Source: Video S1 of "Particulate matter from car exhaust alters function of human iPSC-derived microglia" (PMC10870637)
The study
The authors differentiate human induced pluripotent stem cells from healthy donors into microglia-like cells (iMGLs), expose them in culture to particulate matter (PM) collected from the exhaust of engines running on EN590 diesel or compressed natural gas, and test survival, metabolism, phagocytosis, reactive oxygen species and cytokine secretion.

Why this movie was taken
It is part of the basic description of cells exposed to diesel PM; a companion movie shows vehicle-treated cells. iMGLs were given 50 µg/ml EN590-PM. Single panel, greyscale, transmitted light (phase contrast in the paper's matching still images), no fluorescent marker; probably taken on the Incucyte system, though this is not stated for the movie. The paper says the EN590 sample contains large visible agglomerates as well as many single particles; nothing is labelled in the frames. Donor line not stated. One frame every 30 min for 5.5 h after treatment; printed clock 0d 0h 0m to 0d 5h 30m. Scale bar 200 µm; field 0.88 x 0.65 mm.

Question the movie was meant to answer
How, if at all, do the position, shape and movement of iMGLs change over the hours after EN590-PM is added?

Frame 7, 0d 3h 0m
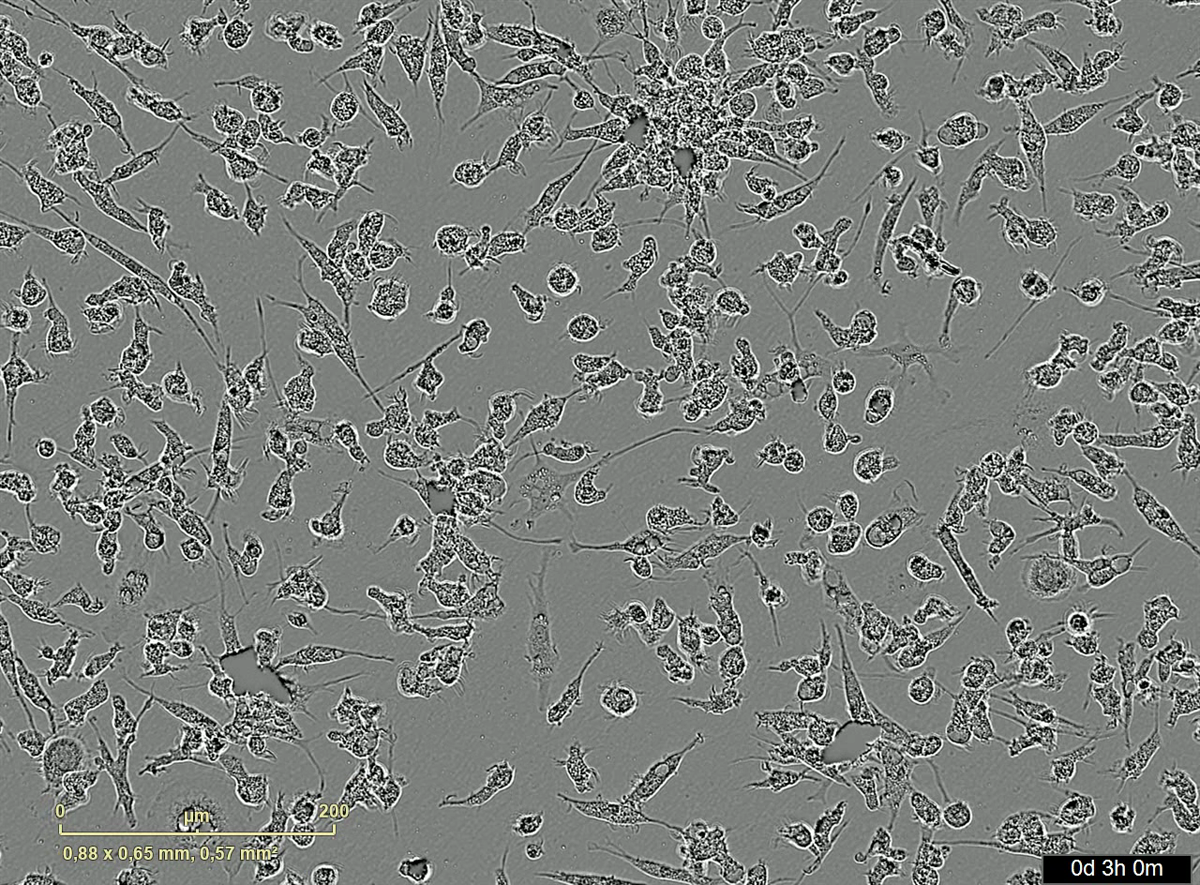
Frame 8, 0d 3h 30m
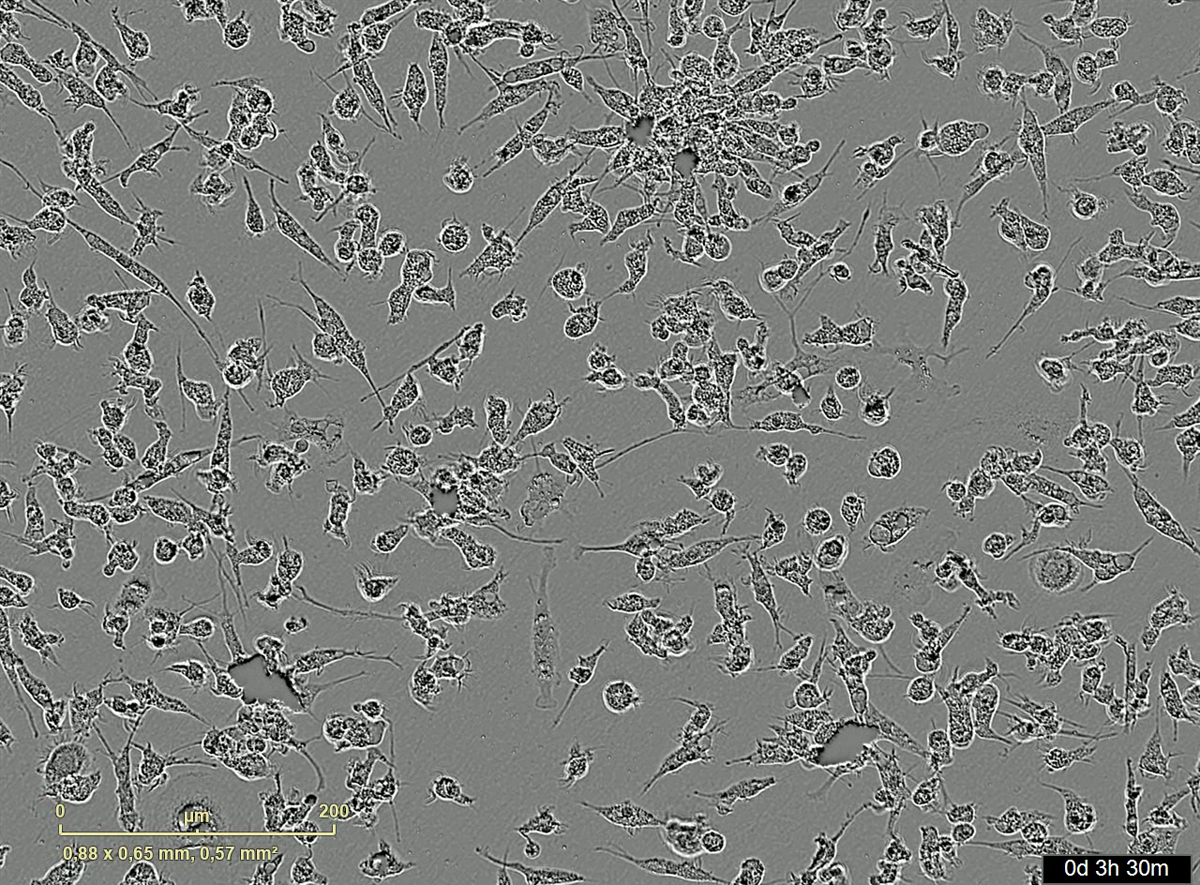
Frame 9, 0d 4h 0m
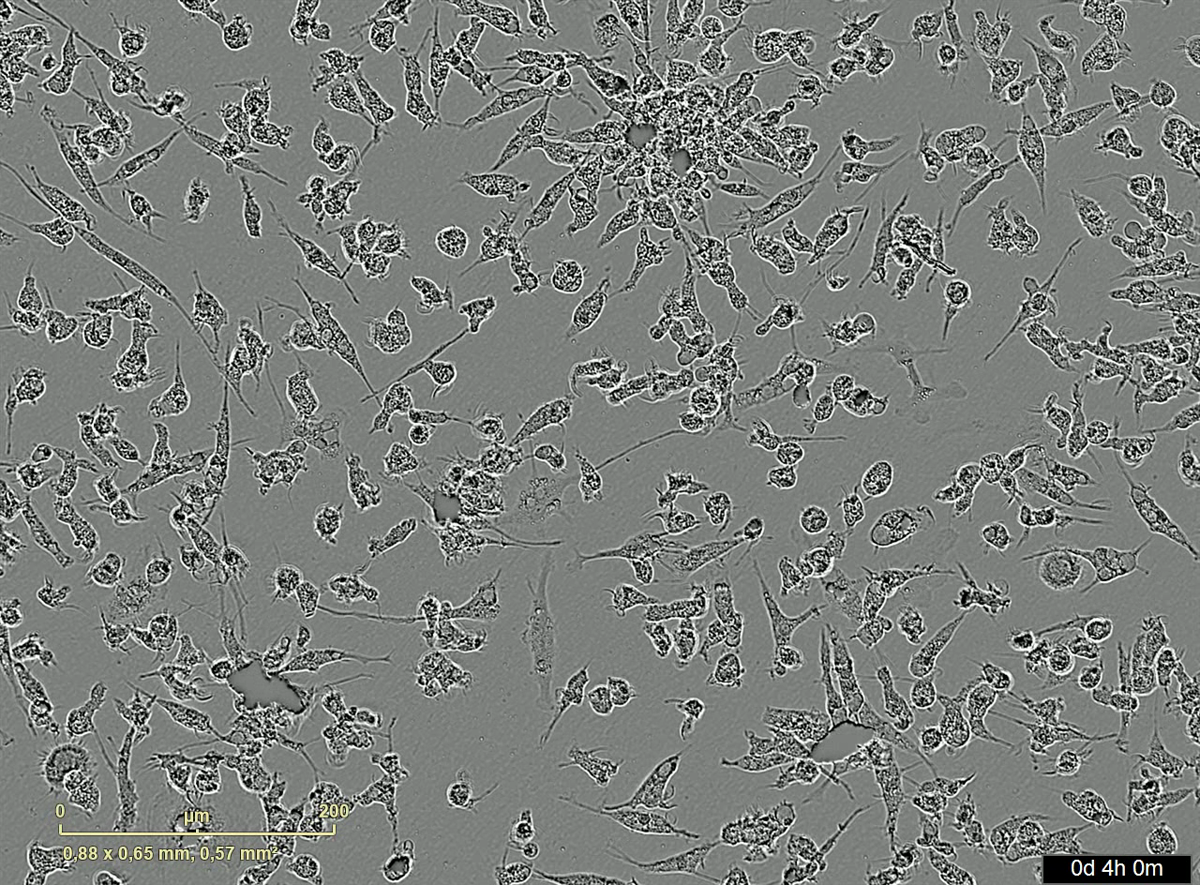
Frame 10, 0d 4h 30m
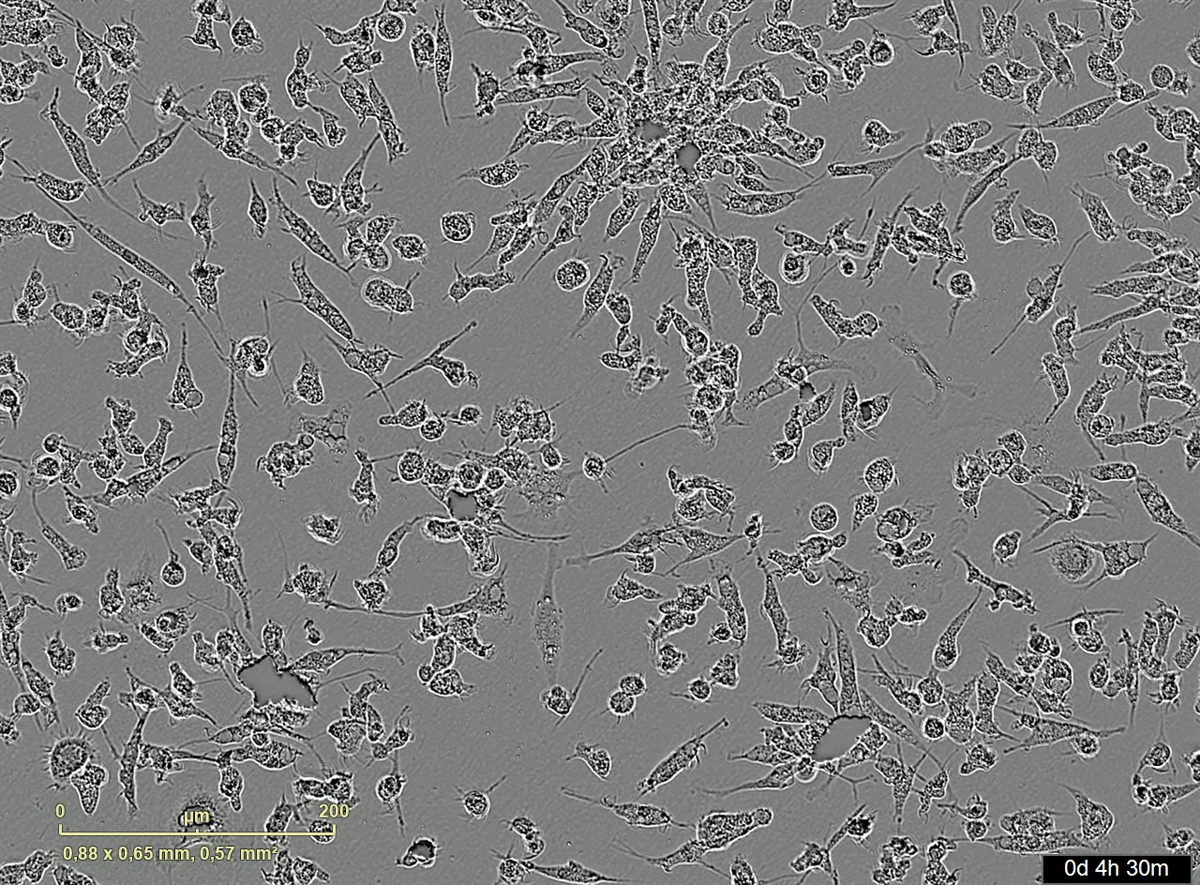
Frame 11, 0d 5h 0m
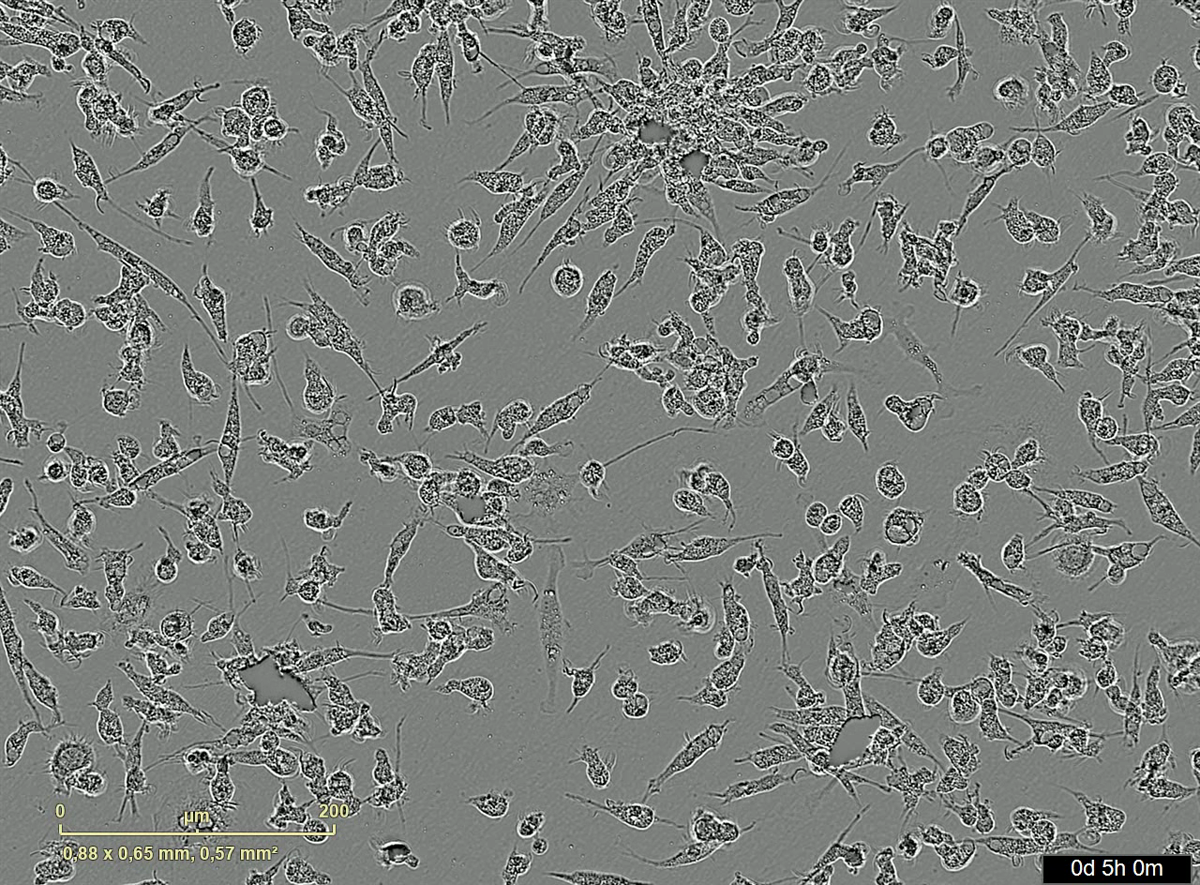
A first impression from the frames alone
A lasting radial aster of spindle-shaped iMGLs forms around one particle pair but not around the other agglomerates. Seen in frames: inward-pointing cells stand out by 3 h and form a clear starburst from 3 h 30 min to the end, with more spokes added below at 5 h 30 min. The central, lower-left and lower-right agglomerates are also held by cells but never build an equally wide aster. Inference: order appears only after about 3 h of crowding, so it may need a threshold number of cells, a relayed cue (ATP/ADP, chemokine or complement from the first cells) or tension carried outward through cell contacts. Uneven particle chemistry or size is an alternative. The background does not mention collective ordering.

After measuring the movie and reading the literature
Microglia form a starburst around soot particles
In one movie, human microglia-like cells around one of four clumps of diesel soot became arranged like lasting spokes over about five hours; the paper's own 24 h picture shows a similar spoke pattern around single soot lumps.

What the movie cannot test comes first: there is one PM field, a frame every 30 min, no cell tracks, no inert beads and no blockers. Cause is open.

The starburst itself is real, at 1 of 4 agglomerate sites. Cells around the upper pair end up pointing at the clump. I measured how far local cell axes follow the radius, 66-114 µm from the pair. The index stays at 0.05-0.23 up to 3.5 h, then is 0.34, 0.40, 0.39 and 0.46 from 4 h to 5.5 h. Random centres average near zero. The densest quarter of vehicle centres reach only 0.25 at 4.5 h and 0.18 at 5.5 h. The rise survives five segmentation settings and shifted centres. It does depend on distance: nearer the core, order is weak or absent. The early stage shift was allowed for.

Two parts of the first account fail. Order at 3 h (0.19) is no higher than at 0 h (0.20), and some spindle cells already radiate in the first frame, which also holds a packed clump and so is not a clean pre-exposure state. Nor is the pair unique. The lower-right agglomerate, nearly bare at 0 h, has radial order at 2.5-4.5 h, earlier than the pair but not lasting in this measure. The central and lower-left sites show none.

The likeliest explanation, at about even odds, is space. The core is full from the start, and the next shell fills from 0.62 to 0.85 cover before and during the ordering. Late cells can hold on only at the rim and so lie along the radius. Three measurements speak against it: cover at 81-114 µm does not rise, order is low in the very shell that fills, and the lower-right site orders without such crowding. A relayed signal or tension between cells remains possible; neither is shown, and no threshold number of cells can be drawn from one site.

The paper says that cells cluster around visible particles and that their elongated shape likely reflects migration to them. Its Fig. 1d at 24 h pictures elongated cells radiating from single agglomerates at three doses. The pattern is thus shown, though not named or measured. Microglia gathering around an insoluble deposit within 6-7 h is known from BV-2 cells and amyloid, partly through CCL5.

What remains new is one time course at one site. Several fields, shorter intervals and inert beads would be needed before speaking of collective ordering. I score it low.

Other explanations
1. Relayed signal (ATP/ADP, chemokine, complement) from the first cells (about 20% as main cause of the order). FOR: order grows late, and outer cells turn without a rise in cover; BV-2 recruitment to Aβ partly needs CCL5 (PMC2878297). AGAINST: no gain or depletion at 114-190 µm, though the test may miss a small one. Untested.
2. Tension through cell contacts (about 10%). FOR: the two particles shift and rotate relative to each other, so cells seem to pull; outer cells turn without added cover. AGAINST: no direct evidence. Untested.
3. Particle size or chemistry (about 10%). AGAINST size: the lower-left lump looks at least as large as either particle of the pair yet has no measured order (size by eye, particles may be hidden in the clump). Chemistry untestable.
4. Chance or dense-clump geometry (about 5%). AGAINST: dense vehicle centres stay at or below 0.25 and 0.18 at the two late times tested. FOR: one site, overlapping null centres, result depends on ring.
5. General elongation of PM cells: contributes, not sufficient. Isolated cells with aspect ratio >2: 17% at 0 h, 16% at 4 h, then 38% and 30% in PM; 11-21% in vehicle (32-81 objects per frame). Random PM centres average no radial order.

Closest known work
Nearest: PMC10870637 (source, opened): same cells and particles; clustering and elongation stated, radial arrangement visible in Fig. 1d; not measured.
PMC2878297 (opened at passages): BV-2 microglia in time-lapse migrate to and surround Aβ aggregates at 366-420 min, clustering partly CCL5-dependent, moving cells with long tails. Same kind of recruitment and time scale; different target and cell line; no radial order in the passages read.
PMC11088073 (opened by keyword): macrophage chemotaxis to silica fibres; no match for rosette, cluster, radial, surround.
PMC8046819 (abstract only): peritoneal macrophages cover fibrin clots in mice.
PMC1325251 (opening of abstract only): carbon black makes epithelial cells release macrophage chemotaxins.
Left as new: only a measured 5.5 h time course of radial order at one site.

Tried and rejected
Automatic detection of agglomerates by flat dark regions failed, so centres were placed by eye. Two scripts returned no output and were rerun. Sharp onset at 3 h: rejected. Exclusivity to the pair: rejected by the lower-right site and Fig. 1d. Order in inner rings: mostly absent. Long-range recruitment as depletion beyond 114 µm: none found, sensitivity not shown. Correction for about 72 tests, particle size measurement and single-cell tracking were not done.

